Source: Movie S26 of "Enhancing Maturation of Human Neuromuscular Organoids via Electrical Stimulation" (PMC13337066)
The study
The authors grow organoids containing spinal cord neurons and skeletal muscle from human induced pluripotent stem cells, give some of them repeated electrical pulse training, and compare their structure and function with those of organoids that were never trained.

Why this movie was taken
It is the untrained ("non-paced") control in a mechanical test of day 60 organoids, apparently from the WTC-11 line with GFP-tagged titin. One whole organoid sits in a stimulation chamber and is filmed in brightfield; no fluorescence is shown and colours are not markers. The test pulses are 1 Hz, 10 V, 10 ms. Per the methods, recordings last 60 s and pulses are delivered after the first 10 s; no clock or pulse marker is visible in the two frames supplied. The authors measured projected area over time relative to baseline, and refer to a dark muscular region without outlining it here. Single panel; scale bar 1 mm. The text label is present in the first frame and absent in the last.

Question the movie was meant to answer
Does the organoid move or change shape or area during the recording, when and where, and is there any relation to the pulse timing?

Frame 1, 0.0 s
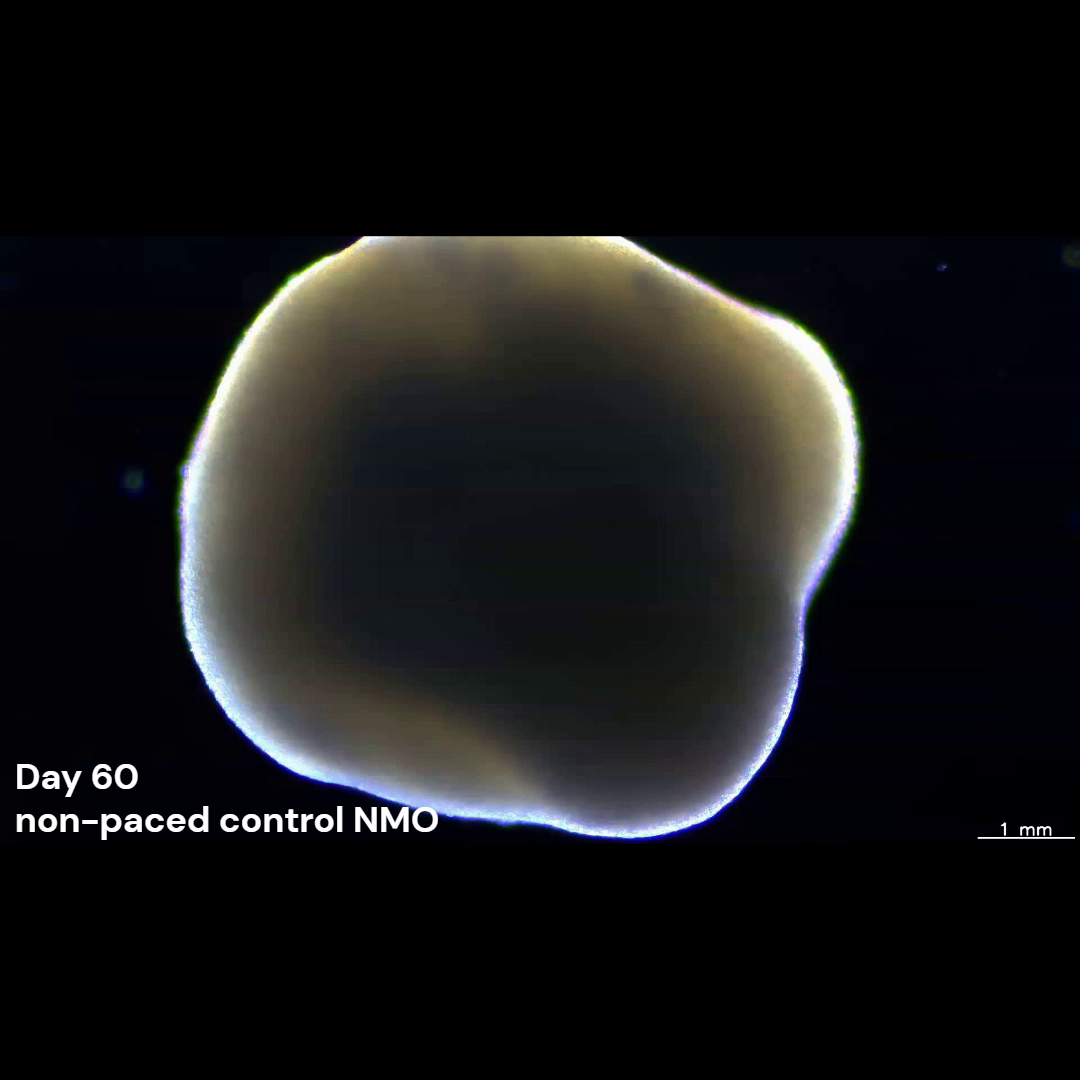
This neuromuscular organoid combines human spinal cord neurons and skeletal muscle that developed together for 60 days without electrical training. In such tissue, motor neurons can release acetylcholine onto muscle fibres; the depolarised fibres release calcium from the sarcoplasmic reticulum, and myosin pulls on actin in sarcomeres that titin holds in register. A field pulse could enter this chain at the motor axons or excite the muscle membrane directly, so an area change alone would not prove neuromuscular transmission. At 1 Hz, mature fibres would be expected to twitch and relax between pulses. The test asks whether untrained muscle is excitable, organised and strong enough to deform the whole organoid.

By the stated protocol, this frame falls in the 10 s before stimulation and serves as the resting reference, though one still cannot exclude spontaneous contraction. The tissue is roughly 7 mm across, with smooth, rounded lobes, a shallow indentation on one flank and a continuous margin. Its broad dark interior passes little light; dense muscle may contribute, but so could sheer thickness or dying cells in a poorly oxygenated core, and brightfield cannot separate these. The paler periphery is probably thinner or less dense tissue. One edge lies outside the field, so complete projected area cannot be measured here.

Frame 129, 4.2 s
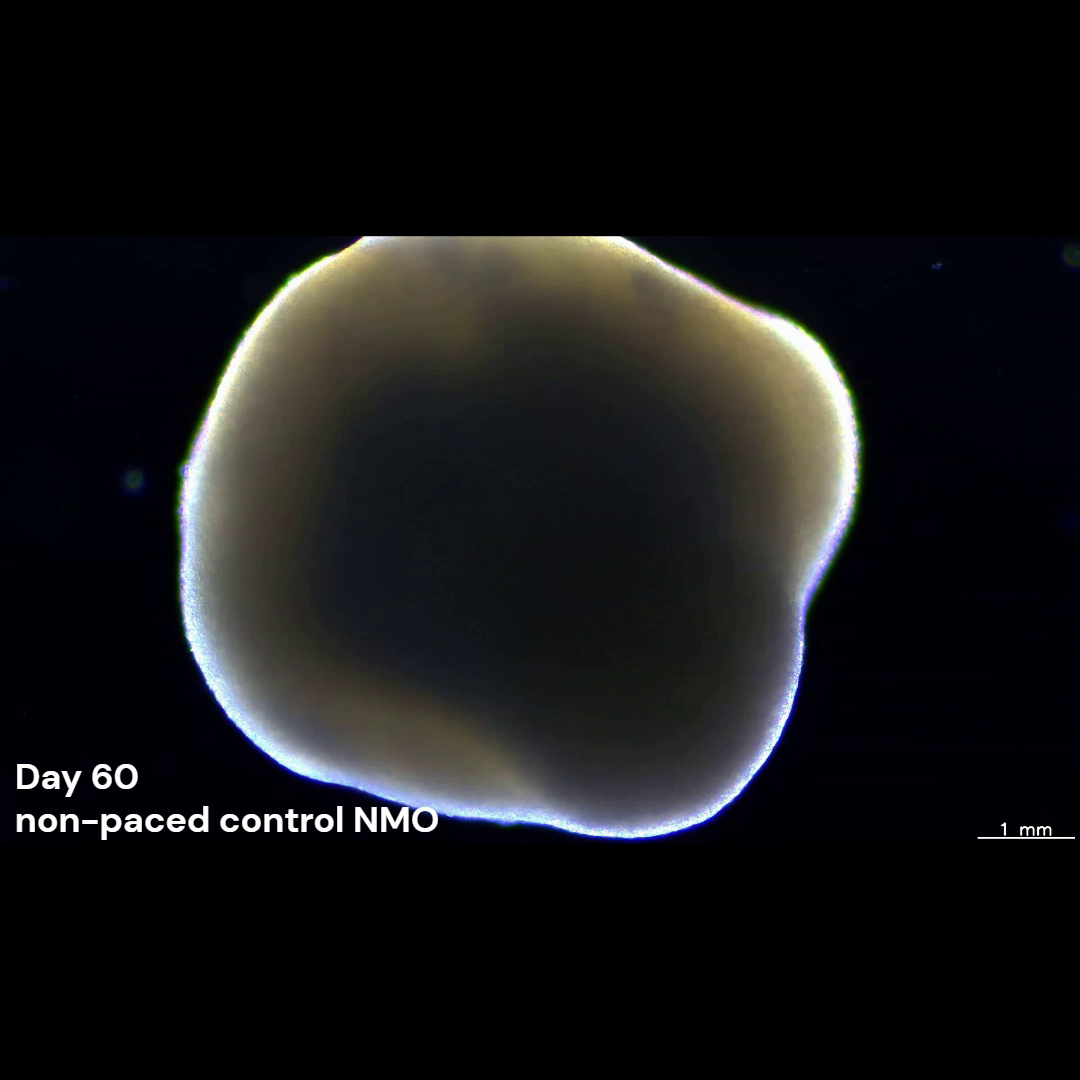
The organoid stays mechanically quiet over these four seconds. Its lobes, flank indentation and visible margin hold their places to within about 2 µm, with no inward pull, bulging or drift of the whole tissue at any moment in the interval. If movie time matches recording time, this is still before the first pulse, so the stillness gives a very stable baseline against which even a small contraction should stand out. The organoid also shows no spontaneous twitching of its surface in this period.

That does not mean the cells are silent. Motor neurons may be firing below the level that recruits muscle, and a few fibres could be twitching out of step deep inside, their force absorbed by the surrounding passive tissue. The slight tonal change in the dark interior comes without any movement of the margin and is more likely image processing than muscle activity. Excitability remains untested until the pulses begin.

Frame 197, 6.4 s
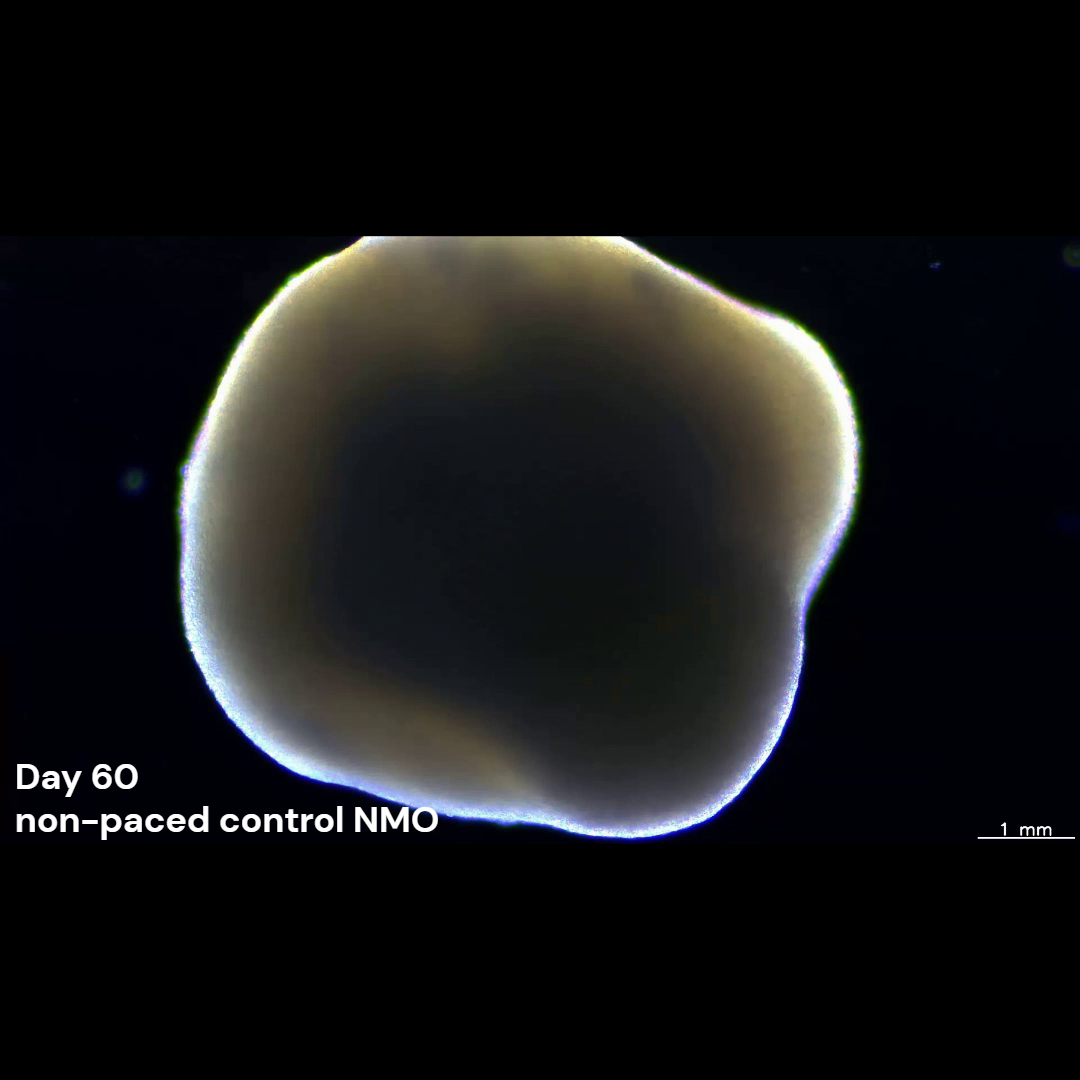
The organoid remains mechanically at rest, with no visible shortening, bulging or drift. Along the flank facing the open medium, the surface cells and a small bump on the margin hold their places throughout, and the indentation on the opposite flank neither deepens nor opens by more than about 2 µm. This weakens the case for a sustained contraction, a slow rhythmic wave or isolated spontaneous twitches strong enough to reach the surface. Engineered human muscle takes about 0.1 s to reach peak twitch force and a further 0.15 s to relax halfway (PMC9745484), and no displacement of that kind interrupts the stillness.

If movie time follows recording time, the pulses have still not begun, so this quiet extends the baseline and says nothing yet about whether the untrained muscle can respond. Motor neurons and scattered fibres may be active without enough synchrony to move the surface.

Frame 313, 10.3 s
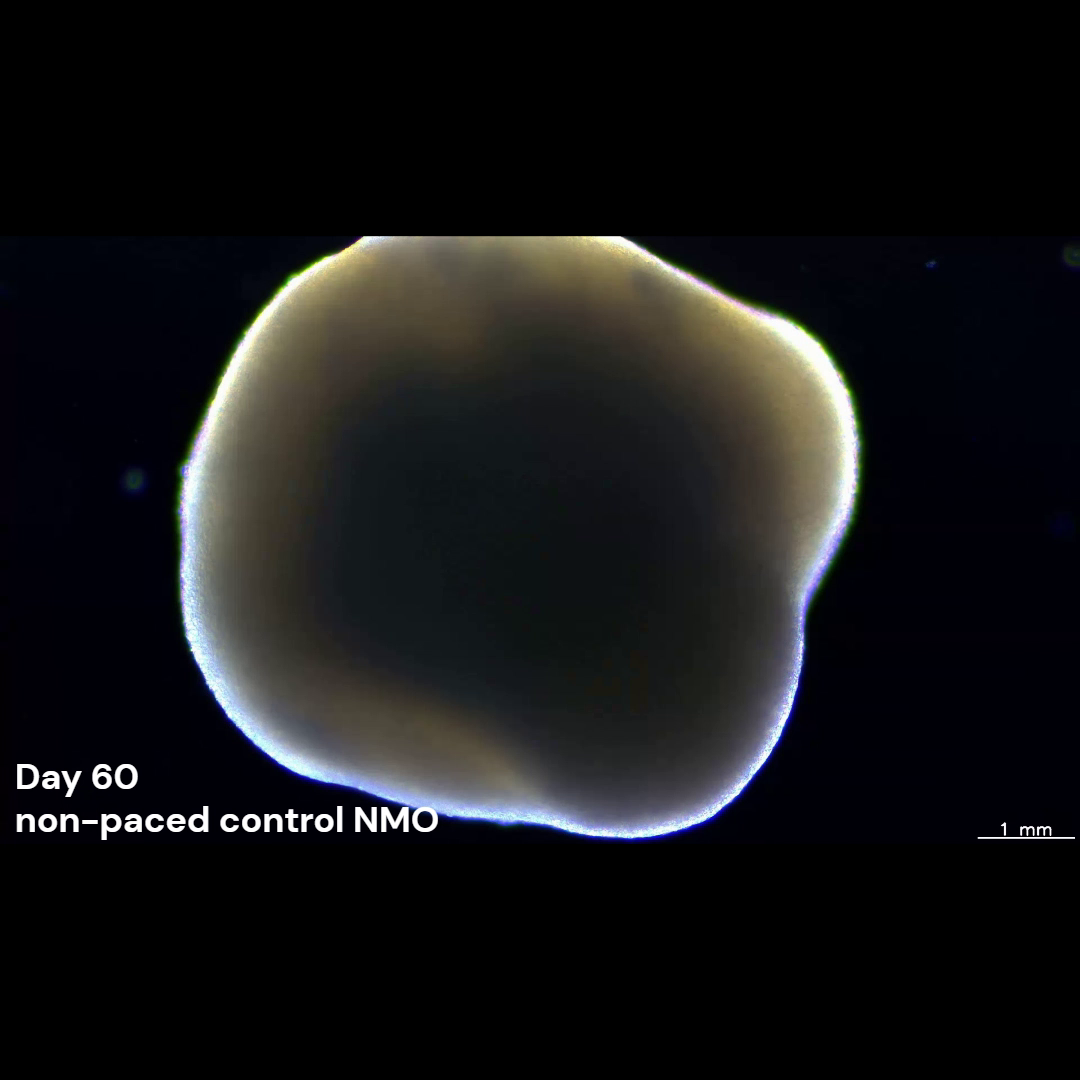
The organoid reaches the nominal start of stimulation still at rest. The protruding lobe, the indentation beneath it, the dark lobe and the opposite flank all stay within about 2 µm of their starting outline, so the untrained muscle shows no build-up of tone and no spontaneous contraction at its surface during the baseline.

If movie time matched recording time exactly, a first pulse at 10.0 s would have fallen about 0.3 s before this moment. Excitation reaches the contractile machinery within milliseconds, and engineered human muscle takes about 0.1 s to reach peak twitch force (PMC9745484), so a response strong enough to move the margin should have appeared by now. The margin does not move at any point between 10.0 and 10.3 s. Either the muscle did not respond or, perhaps more likely, no pulse has yet arrived, because the pulse itself is unmarked. This is therefore not evidence that the muscle fails to respond.

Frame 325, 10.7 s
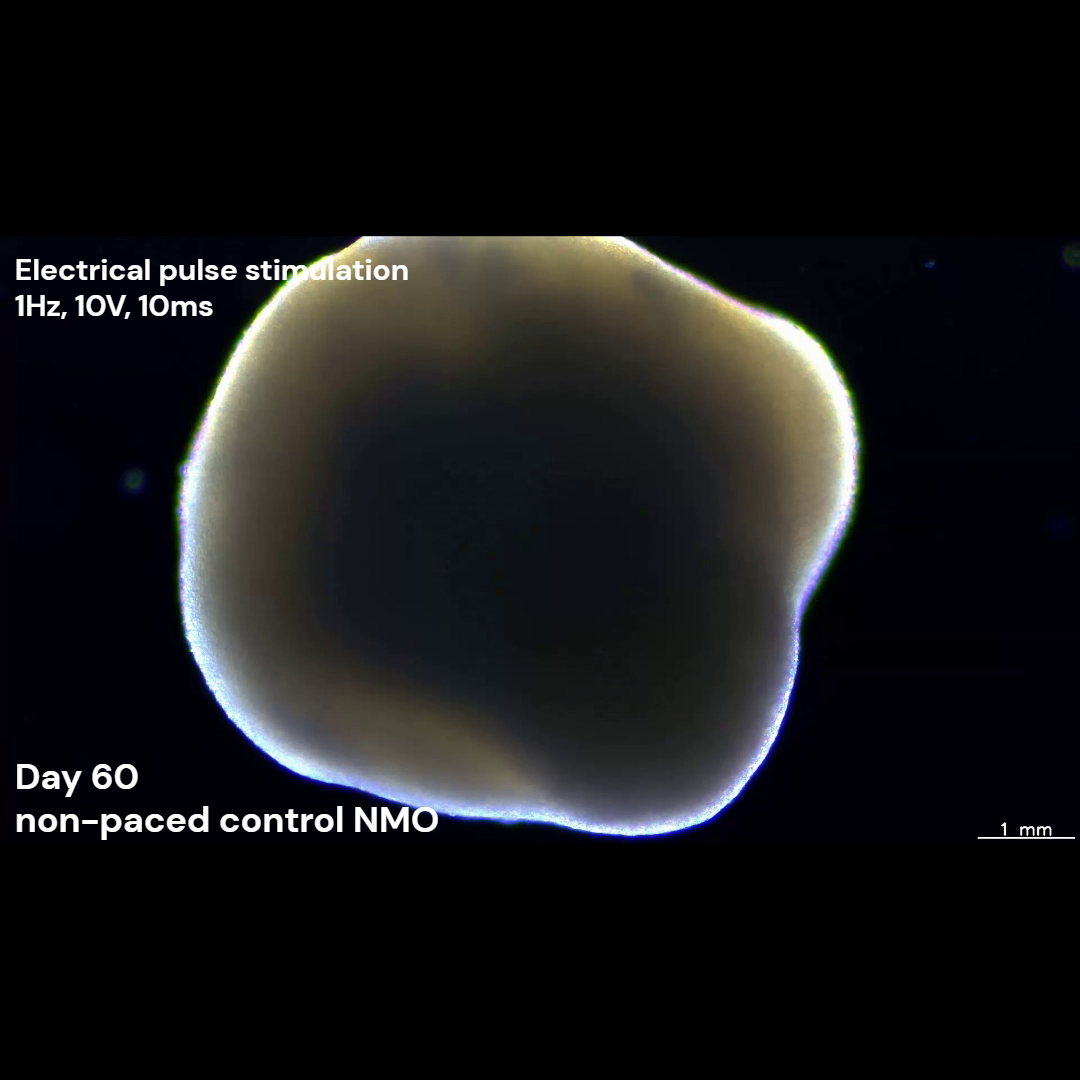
The untrained muscle now contracts, just as stimulation is switched on. The flank from the indentation to the upper side of the dark lobe draws inward by about 45 µm, and a second stretch of margin, where the dark lobe meets the pale tongue of tissue below, is pulled in by roughly 30 µm. Both begin to move together at about 10.4 s, within 0.13 s of the label's appearance, and are still shortening at the end of the interval. A particle lying on the dish stays put, so this is not stage movement.

This speed fits calcium-triggered shortening of muscle fibres, and two well-separated stretches moving in step suggest a shared trigger. The protruding lobe shifts inward by about 12 µm and the opposite flank outward by about 5 µm, as if the contracting side tugs the rest of the body slightly. The pulse may have excited fibres directly or through motor axons; the movement cannot tell which.

The baseline therefore lasted until about 10.4 s, not 10.0 s.

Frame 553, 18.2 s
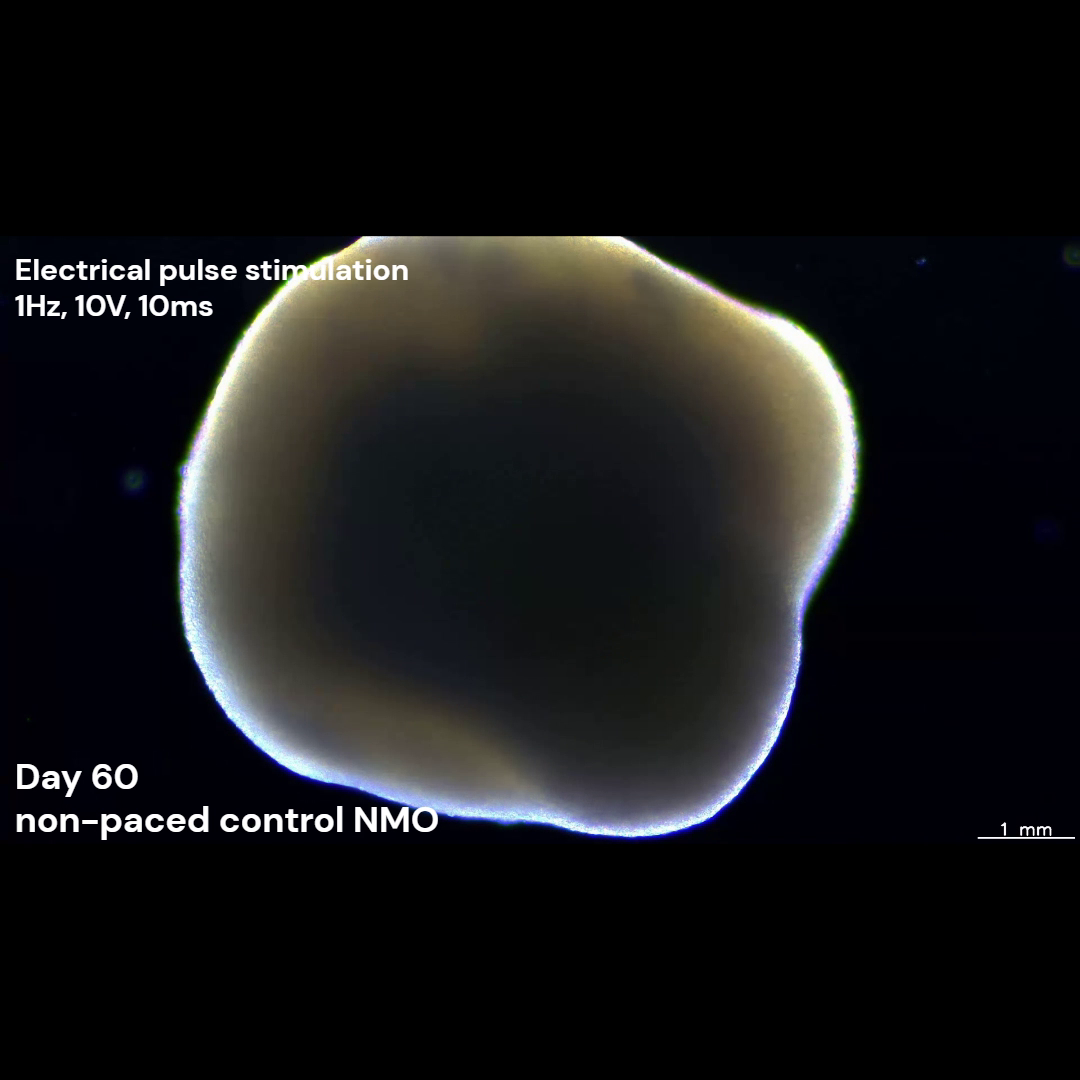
The untrained muscle twitches repeatedly, about once per second. After the first pull, which peaks near 50 µm at 10.9 s, the indentation and dark lobe contract seven more times by 18.2 s. Each twitch pulls the flank in by roughly 15 to 20 µm over 0.3 to 0.4 s and lets it out over about 0.6 s; the lower margin beside the pale tongue moves with it. A 1 Hz rhythm absent from the baseline fits contractions driven one-for-one by the pulses.

Relaxation is incomplete. The lobe returns only to about 30 µm inside its resting outline before the second pulse, and to about 22 µm inside it by 18.2 s, just before the next twitch. Either some fibres keep active tension, because calcium reuptake is slow, or the soft tissue recoils too slowly to recover in one second. During the strongest twitches the lobe's tip, between the two pulled stretches, bulges out by about 10 µm, as expected if squeezed tissue keeps its volume.

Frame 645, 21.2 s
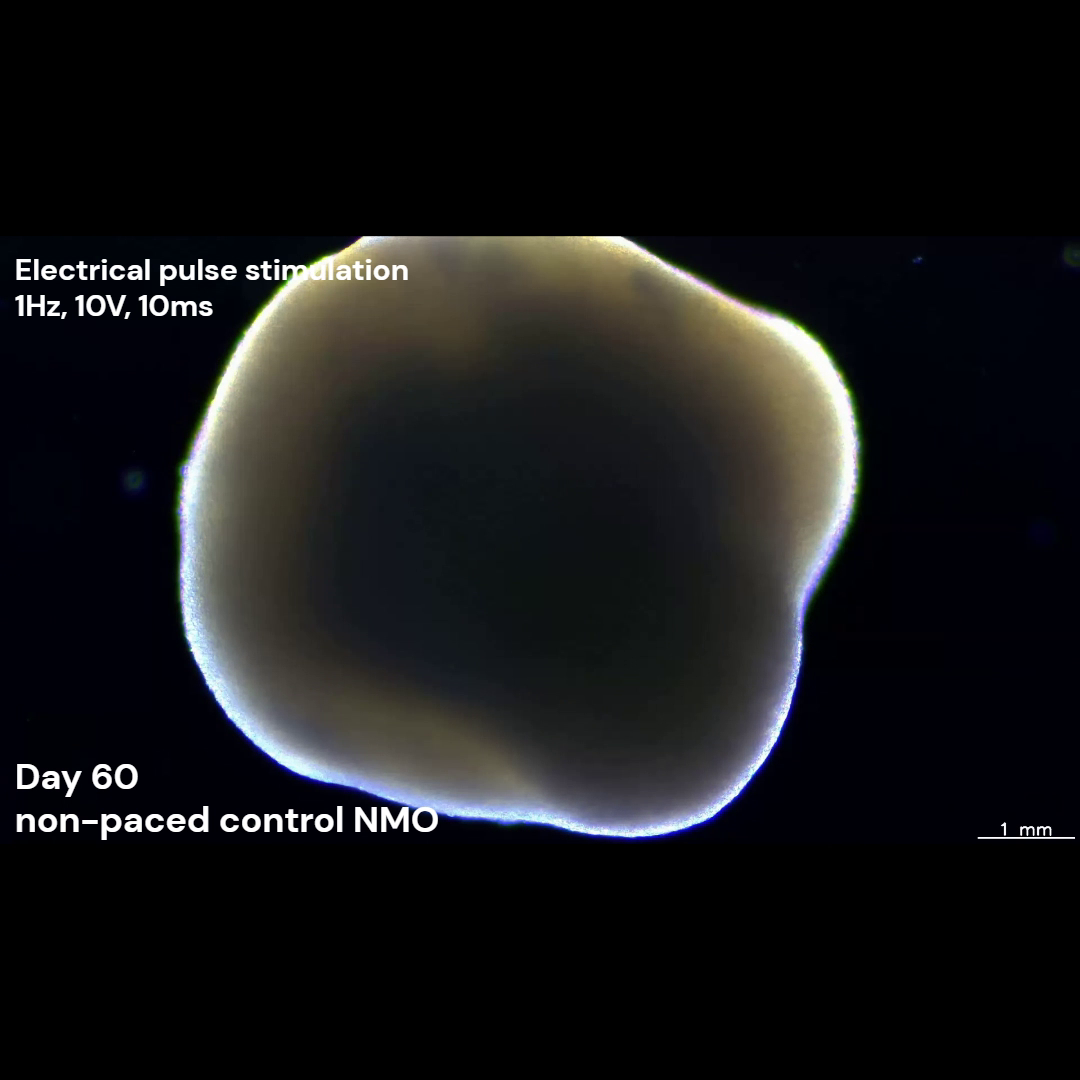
The untrained muscle keeps following the expected 1 Hz pulses, twitching three times in this interval. Each time, the flank between the indentation and the dark lobe pulls in by about 14 µm, and the lower margin beside the pale tongue by about 12 µm; both then relax before the next twitch. The view at 21.2 s falls in the trough between contractions, when calcium has probably been largely cleared and cross-bridges have let go.

The relaxed outline is itself moving slowly outward, from about 24 to 18 µm inside the resting position, so the muscle shows no progressive shortening or build-up of tone. The partly held contraction that came with the first pulses is instead easing. This could reflect fading active tension between twitches, as calcium is returned more completely to the sarcoplasmic reticulum, or delayed elastic recoil of the passive tissue. The margin cannot separate the two.

